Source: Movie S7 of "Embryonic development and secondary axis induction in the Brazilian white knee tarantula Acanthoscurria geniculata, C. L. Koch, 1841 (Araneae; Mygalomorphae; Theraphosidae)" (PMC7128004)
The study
The author describes the embryonic development of this mygalomorph spider in live and fixed embryos, sets up a staging system comparable with other spiders, and tests whether the embryos can be used for tissue manipulation experiments.

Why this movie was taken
It is part of the basic description of normal development. An unmanipulated embryo is filmed in top view, as a single greyscale panel. No fluorescent marker or stain is described, so grey levels reflect natural differences in the tissue. Embryos were glued to the membrane of a culture dish, covered with oil and imaged on a Zeiss AxioZoom.V16 at room temperature (25 ± 2 °C). The recording starts at late stage 2 (blastoderm) and covers stages 2–14, about 16.5 days. The printed clock runs from 0 to 23820 min; about 60 min per distinct frame is inferred, not stated. There is no scale bar in the shown frames.

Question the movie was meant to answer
How do the surface and shape of the living embryo change over this period, and when does each visible change occur?

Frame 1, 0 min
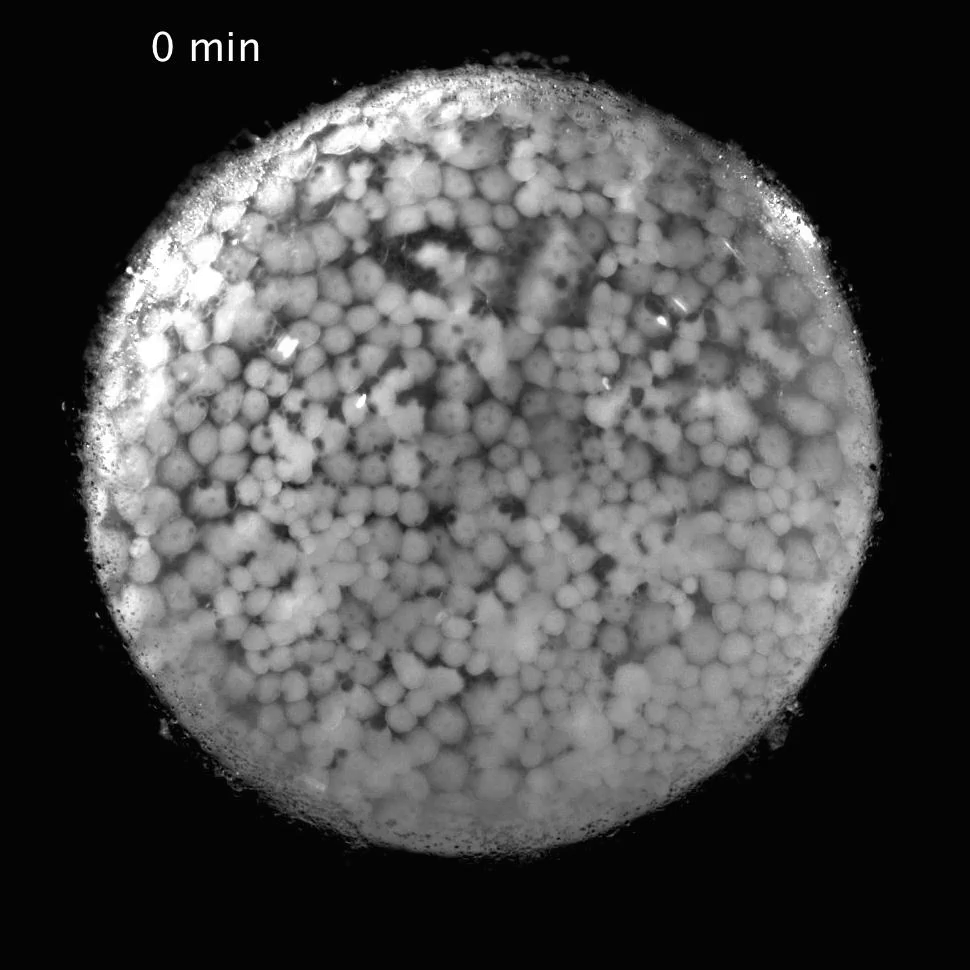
The subject is a whole tarantula embryo: a large yolk store, a blastoderm of cells at its surface, and enclosing egg membranes. The yolk is the food reserve, and the surface cells will build the body. In better-studied spiders such as *Parasteatoda*, blastoderm cells gather on one side into a germ disc. A migrating cell cluster, the cumulus, then breaks its radial symmetry, and the disc opens into a germ band that segments, grows limbs, splits along its midline during inversion, and finally encloses the yolk dorsally. This undisturbed recording tests when, and in what form, such steps occur in a mygalomorph, a lineage that split early from most other spiders.

At late stage 2 the embryo has no visible axis. Tightly packed globules, each about 4% of the egg's width, fill its round outline. Many carry a small dark central spot with fine radiating strands, as expected of a nucleus in its island of cytoplasm, so they are most likely yolk-filled blastoderm cells. In *Parasteatoda*, too, late stage 2 blastoderm cells contain large yolk globules [PMC4982120]. Their uneven sizes and merged-looking patches show that the layer is not yet regular. Darker gaps between them, one crossed by fine strands, may hold clear cytoplasm or fluid. No dense, opaque patch marks a germ disc, so any cell gathering is either not yet visible or out of view.

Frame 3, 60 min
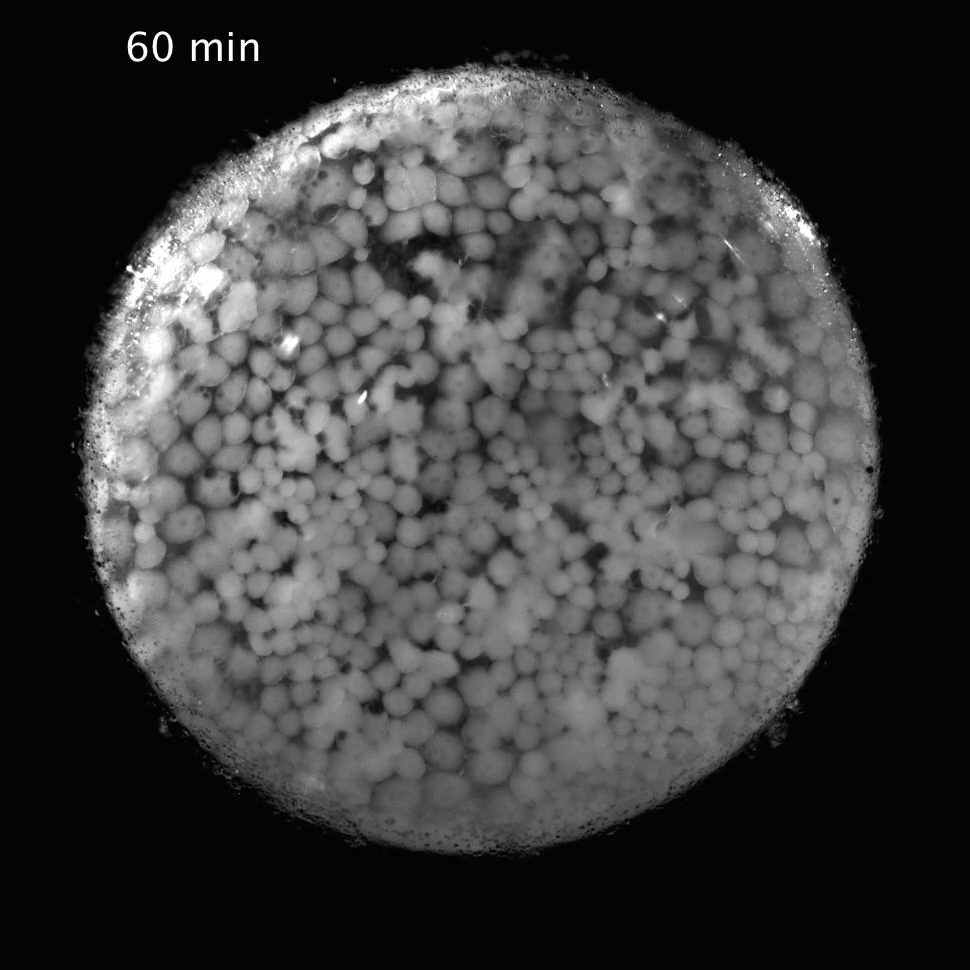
The embryo is still at the blastoderm stage and has no visible axis, but over this hour its surface moves together rather than only shifting locally. The yolk-filled cells converge: those over most of the view move by about half a cell width toward the flank with the clear, strand-crossed space, while cells on that flank move little or slightly the opposite way. The bright membrane specks move much less and the egg outline stays put, so the layer slides beneath its membranes. Most cells keep the same neighbours, and some press into flatter-sided shapes with crisper borders, partly because the focus is sharper.

A contracting surface layer could draw the cells together this way. Resettling of the embryo in its fluid after mounting is just as plausible, since the recording has only begun. I cannot pick out a certain cell division within this single step. No opaque cell patch has formed on the visible side, so germ-disc formation is not yet evident.

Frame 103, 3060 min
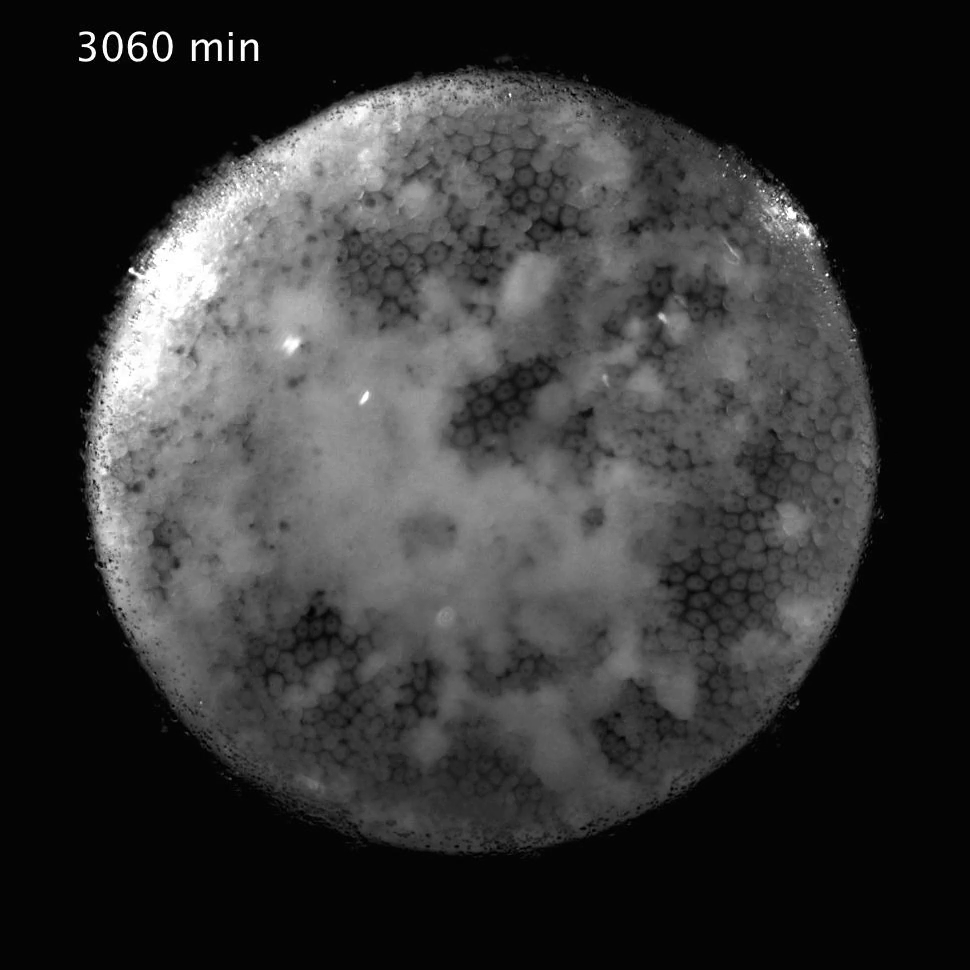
The blastoderm cells of the embryo divide into a finer, more regular layer, and pale, opaque tissue then spreads among them. Large cells with a central spot visibly split in two, for example at about 120 and 720 min. By 600 min the clear gaps have narrowed, the cells are about a sixth narrower, and roughly 30% more of them fit in the central view. They pack into near-hexagonal arrays by about 1560 min. Between 1620 and 1800 min a patch of the array divides in a local wave, each neighbouring cell giving way in turn to smaller ones. Their central spots are therefore probably nuclei, although no nuclear marker proves it.

From about 1900 min, pale areas spread and merge, fastest after 2520 min, leaving islands of polygonal, yolk-filled cells. Continued division, loss of large yolk inclusions and crowding would all make cells scatter more light. In *Parasteatoda*, germ-disc cells become cuboidal while the remaining blastoderm cells stay flat and yolk-rich [PMC4982120], so this could be the first sign of a germ disc. Its edge is still ragged and branching, and cell borders cannot be resolved inside it. The egg outline is unchanged, and no compact disc or cumulus is recognisable, so an axis cannot yet be assigned.

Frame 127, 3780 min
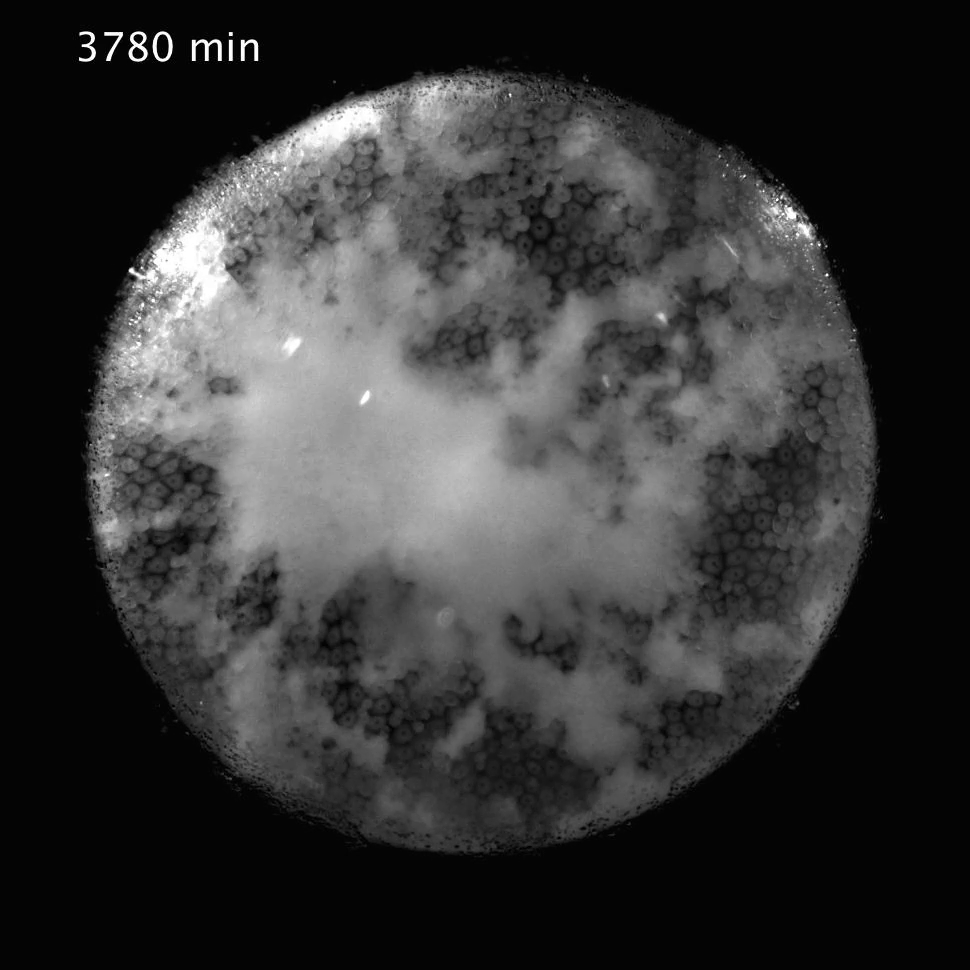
The embryo is now gathering its pale surface material into one continuous field, probably the start of germ-disc formation. Small islands of yolk-filled polygonal cells enclosed in this field shrink and vanish by about 3540 min. From roughly 3420 min the margin then clears: polygonal cells reappear beside the field's outer edge, first on one flank and later on the neighbouring one, while the field's interior becomes smoother and brighter. A patch of polygonal cells beside the field also shifts inward, past bright specks that stay fixed, probably on the egg membrane. The layer therefore moves relative to the membrane.

Clearing outside while thickening inside fits blastoderm cells converging and crowding, rather than pale tissue merely spreading further over the surface. In another movie of this species, whitish patches among the same dark-spotted polygons are identified as cells, which makes dispersed yolk a weaker explanation here. No cell borders are resolved in this field, so I cannot follow individual cells into it. Its opposite side is still ragged, with branching arms, so condensation is incomplete. No cumulus is recognisable.

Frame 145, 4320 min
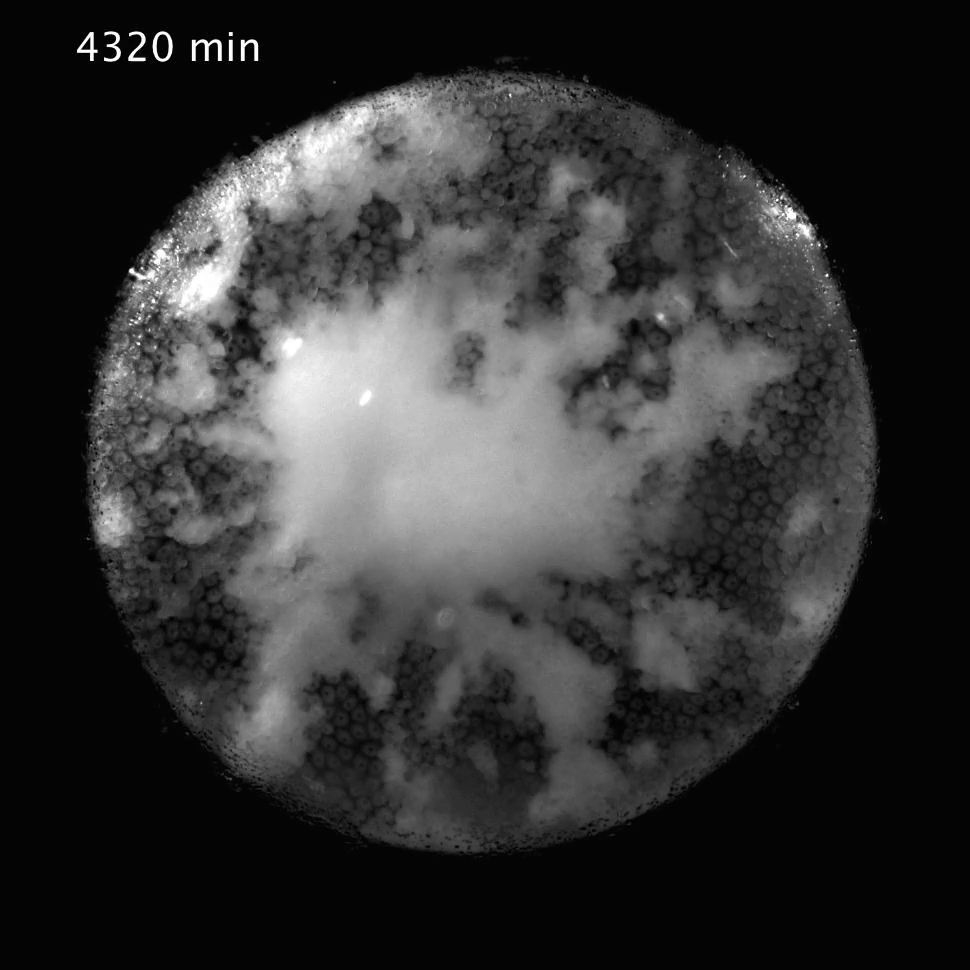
The embryo is condensing its pale field into a smaller, denser, better-bounded patch, which strengthens the case for germ-disc formation. The field's margin draws inward on opposite flanks. On the flank by the brightest part of the rim, a continuous haze breaks up from about 3960 min into separate clumps, with yolk-filled cells between them, and the margin pulls in to one of the fixed specks. Across the field, polygonal cells widen their exposed area; their dark central spots, probably nuclei, are clear there. Meanwhile an embayment of these cells is cut off inside the field and dwindles to a small island, so the field closes its own gaps as it withdraws.

Retreat from several sides, with brightening inside, is what I would expect of blastoderm cells converging and crowding. In *Parasteatoda* the cells left outside the disc stay flat and become huge and yolk-rich [PMC4982120], and the exposed polygons fit that description. Pale arms now run outward like spokes, perhaps streams of cells still joining or tissue stretched by the contracting centre. The patch is still irregular, and no cumulus is visible.

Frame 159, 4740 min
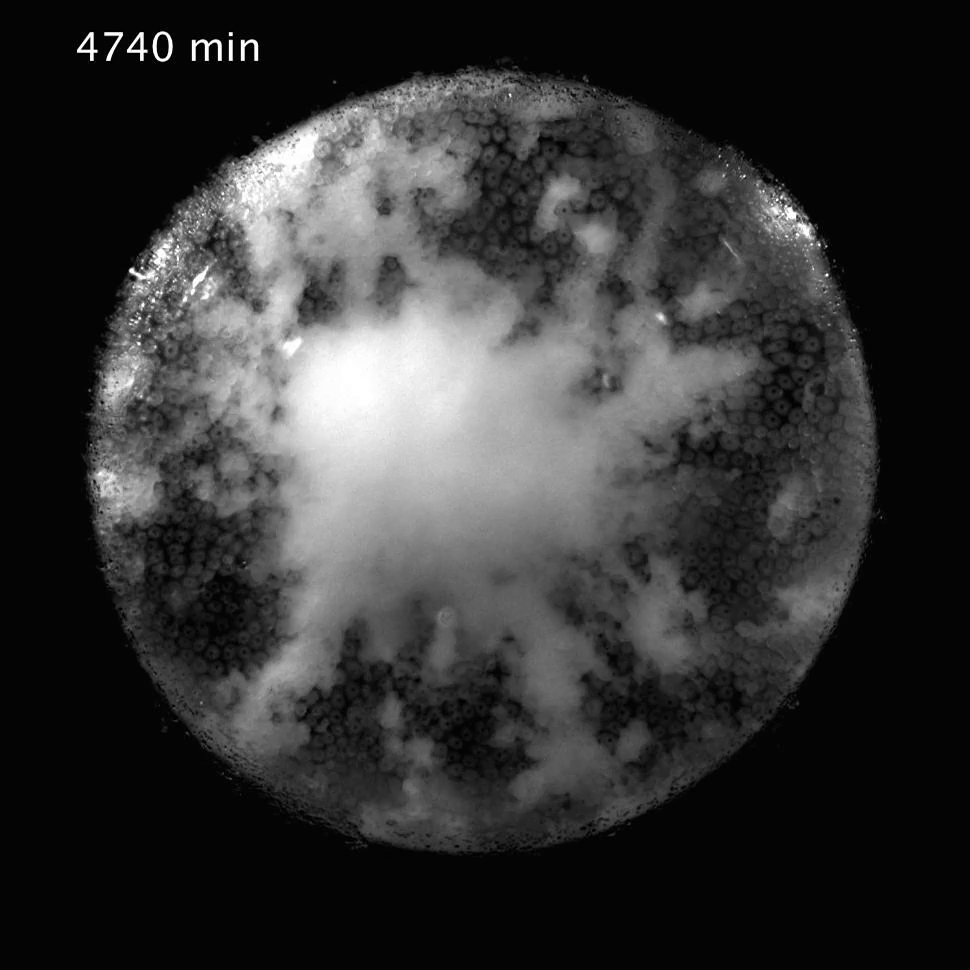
The embryo is now concentrating its pale material into an off-centre, dense region, while outlying material appears to join it. On the flank nearest the brightest rim, pale clumps advance toward the field and shrink the intervening band of yolk-filled cells to two small pockets by about 4680 min, as more such cells become exposed behind them. This shift favours the outer material being drawn inward over the arms merely being stretched. Elsewhere, the enclosed island disappears by about 4560 min, and the neighbouring embayment narrows almost to a hole.

The field brightens most on that same side, markedly after 4440 min, and masks a speck that had stood out over it. Peripheral cells brighten much less, so local thickening is likelier than a lighting change. Crowding or stacking of blastoderm cells would scatter more light. In *Parasteatoda*, a small cluster of internalising cells forms a primary thickening, and some or all of its cells may become the cumulus [PMC5574703]. This region might be an early equivalent, but it has no discrete boundary and no visible ingression, and the brighter lighting on that side or underlying yolk could add to its opacity.

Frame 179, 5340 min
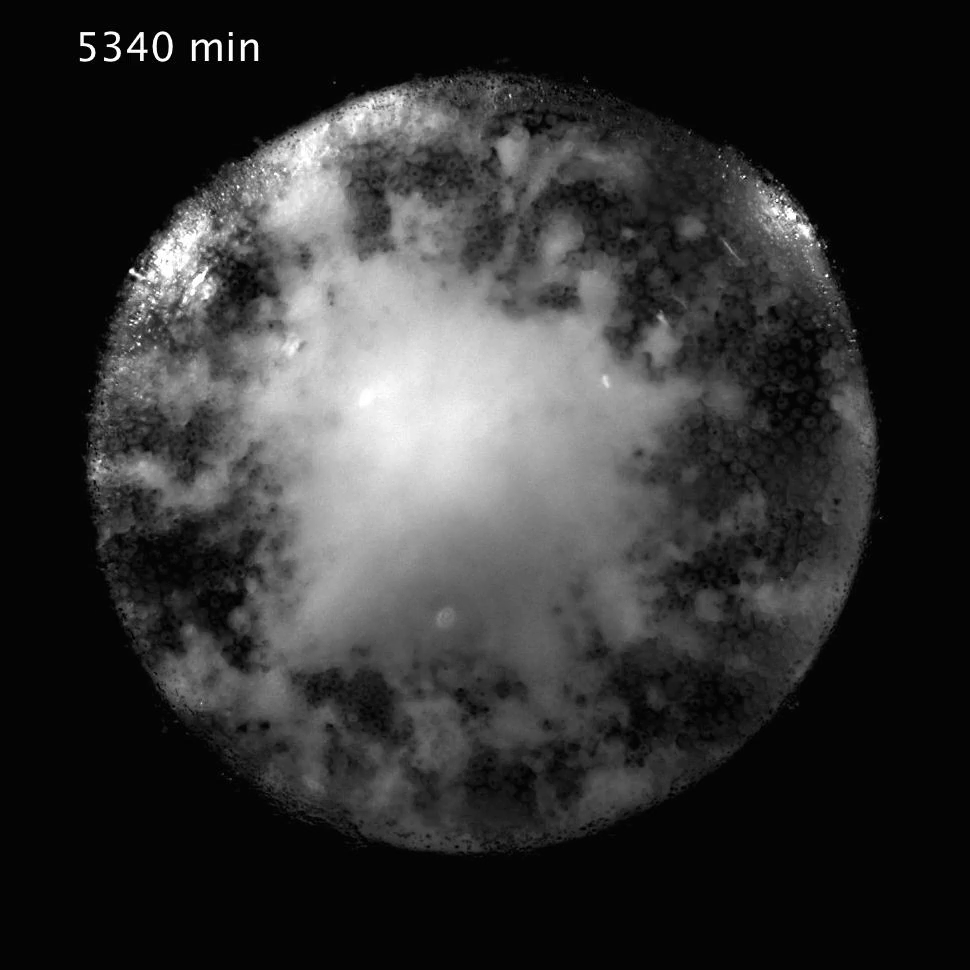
The embryo is drawing outlying pale material into the central field, so the prospective germ disc now grows by incorporation as well as by condensation. On the flank nearest the brightest rim, the two pockets of yolk-filled cells shrink from 4740 min and are nearly closed by 5040 min. The outer clumps then fuse with the field, while a band of polygonal cells opens behind them, most clearly by 5280 min. Elsewhere the spoke-like arms shorten or break into haze, and the gaps between them near the field fill. This fits blastoderm cells arriving along the arms, though single cells cannot be followed.

The densest region shifts toward the field's middle and becomes more diffuse after about 5160 min, so the speck it had masked reappears by 5280 min. Material is probably being redistributed as the disc consolidates. This weakens my suggestion of a primary thickening: the region has not become discrete, and its inward shift is opposite to the centre-to-rim cumulus migration known in *Parasteatoda*. No axis is yet evident.

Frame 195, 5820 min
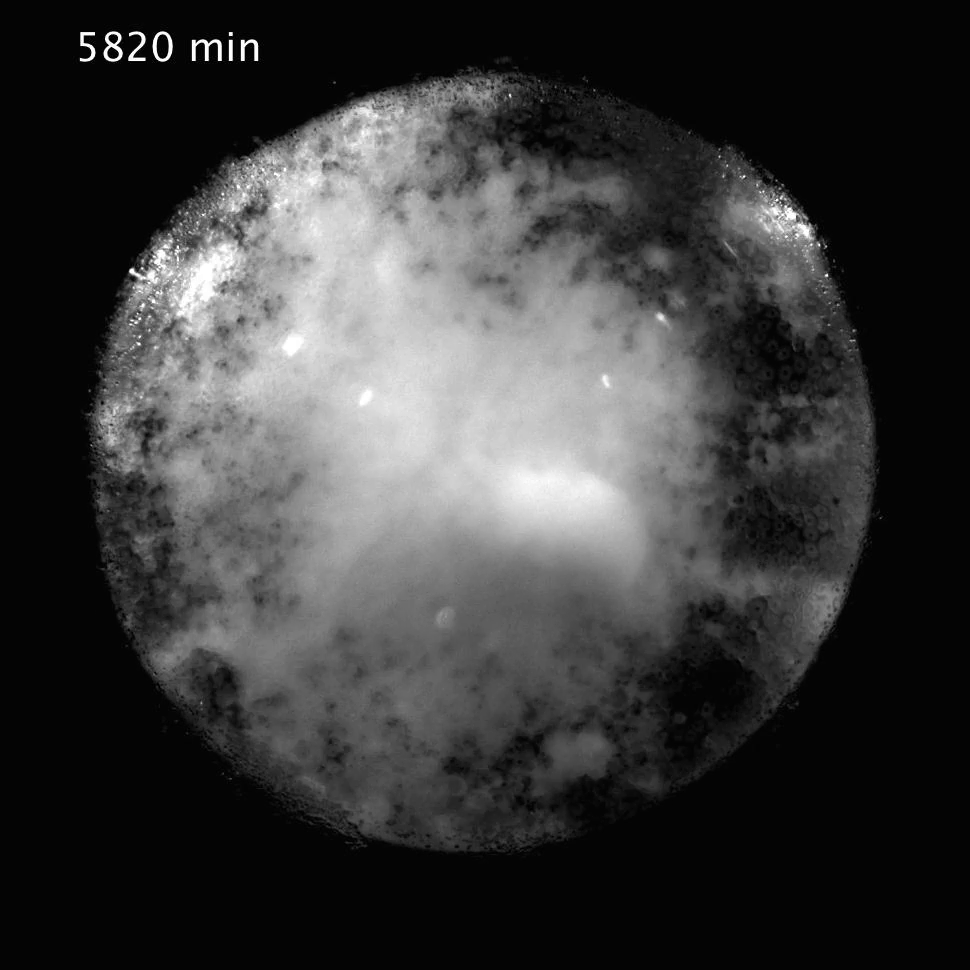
The embryo now concentrates pale material into a discrete thickening, quite possibly a forming cumulus. A compact bright spot emerges near the field's middle by about 5520 min and sharpens by 5640 min. It then extends off-centre into a curved ridge by 5760–5820 min, while the membrane specks stay put, so the whole egg has not simply rotated. This revives the primary-thickening idea I weakened at 5340 min. Internalised cells piling beneath the surface would scatter more light, and in *Parasteatoda* such a group migrates rimward and sets the dorsal side. The ridge's crisp, shaded edge could also be a bulge or fold catching oblique light, and one short displacement does not yet prove migration or establish an axis.

Around it, the field spreads. Clumps and arms lose their outlines from about 5520 min, and the intervening yolk-filled cells are largely veiled by 5820 min, leaving small dark remnants. Pale blastoderm cells probably move into these gaps: in another movie of this species, whitish cells become migratory when gastrulation begins.

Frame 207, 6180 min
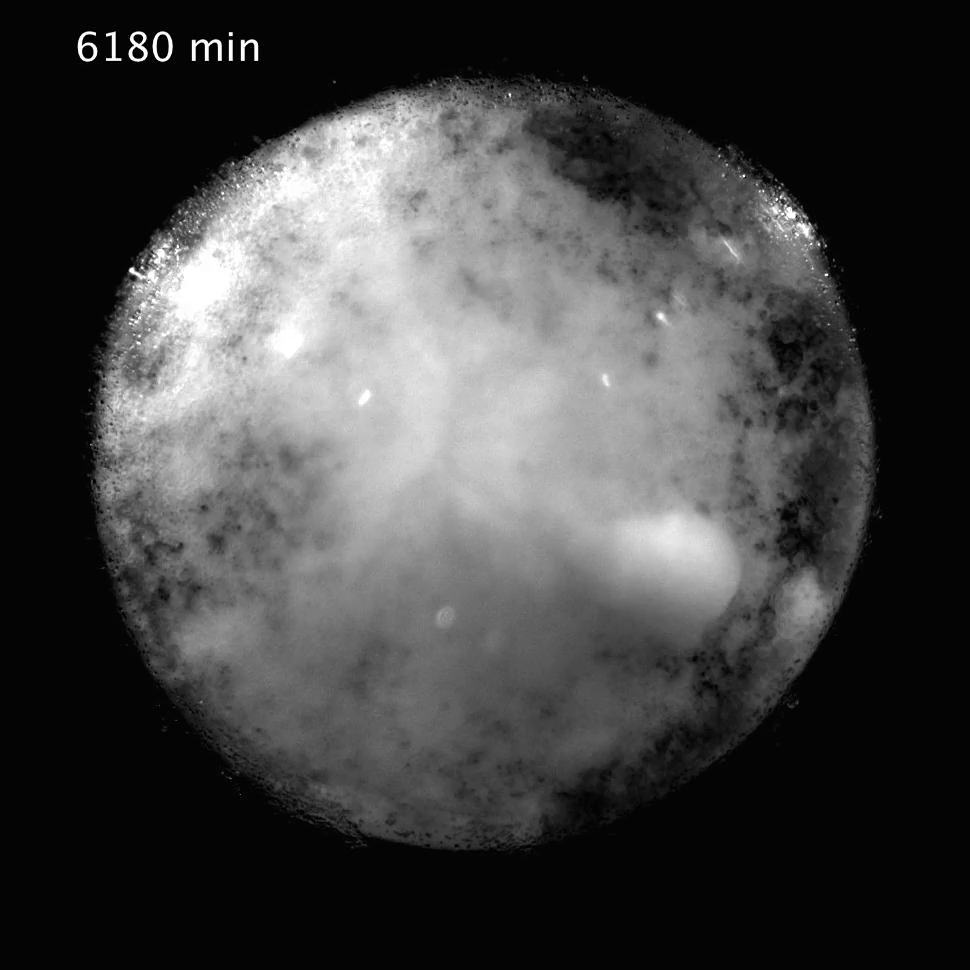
The embryo is breaking its radial symmetry: the thickening travels from near the field's middle toward the rim, as expected of a migrating cumulus. Its rounded front advances steadily, covering about an eighth of the egg's diameter in 6 h while the membrane specks stay fixed. Its rear clears from the centre, and the ridge shortens into a compact mound. This sustained, coherent travel makes a static fold unlikely, though a moving bulge in the yolk is not excluded. Probably a group of internalised cells is crawling beneath the surface layer and lifting it.

The field also spreads over the yolk-filled polygonal cells on that flank, but the mound gains on its margin, so surface expansion alone probably does not carry it. Pale cells are likely still filling gaps there and around most of the rim. In *Parasteatoda*, the cumulus carries a BMP signal, and the disc opens to form the dorsal field when it reaches the rim [PMC5574703]. If that holds here, the flank ahead is the future dorsal side, but no tissue response is visible yet.

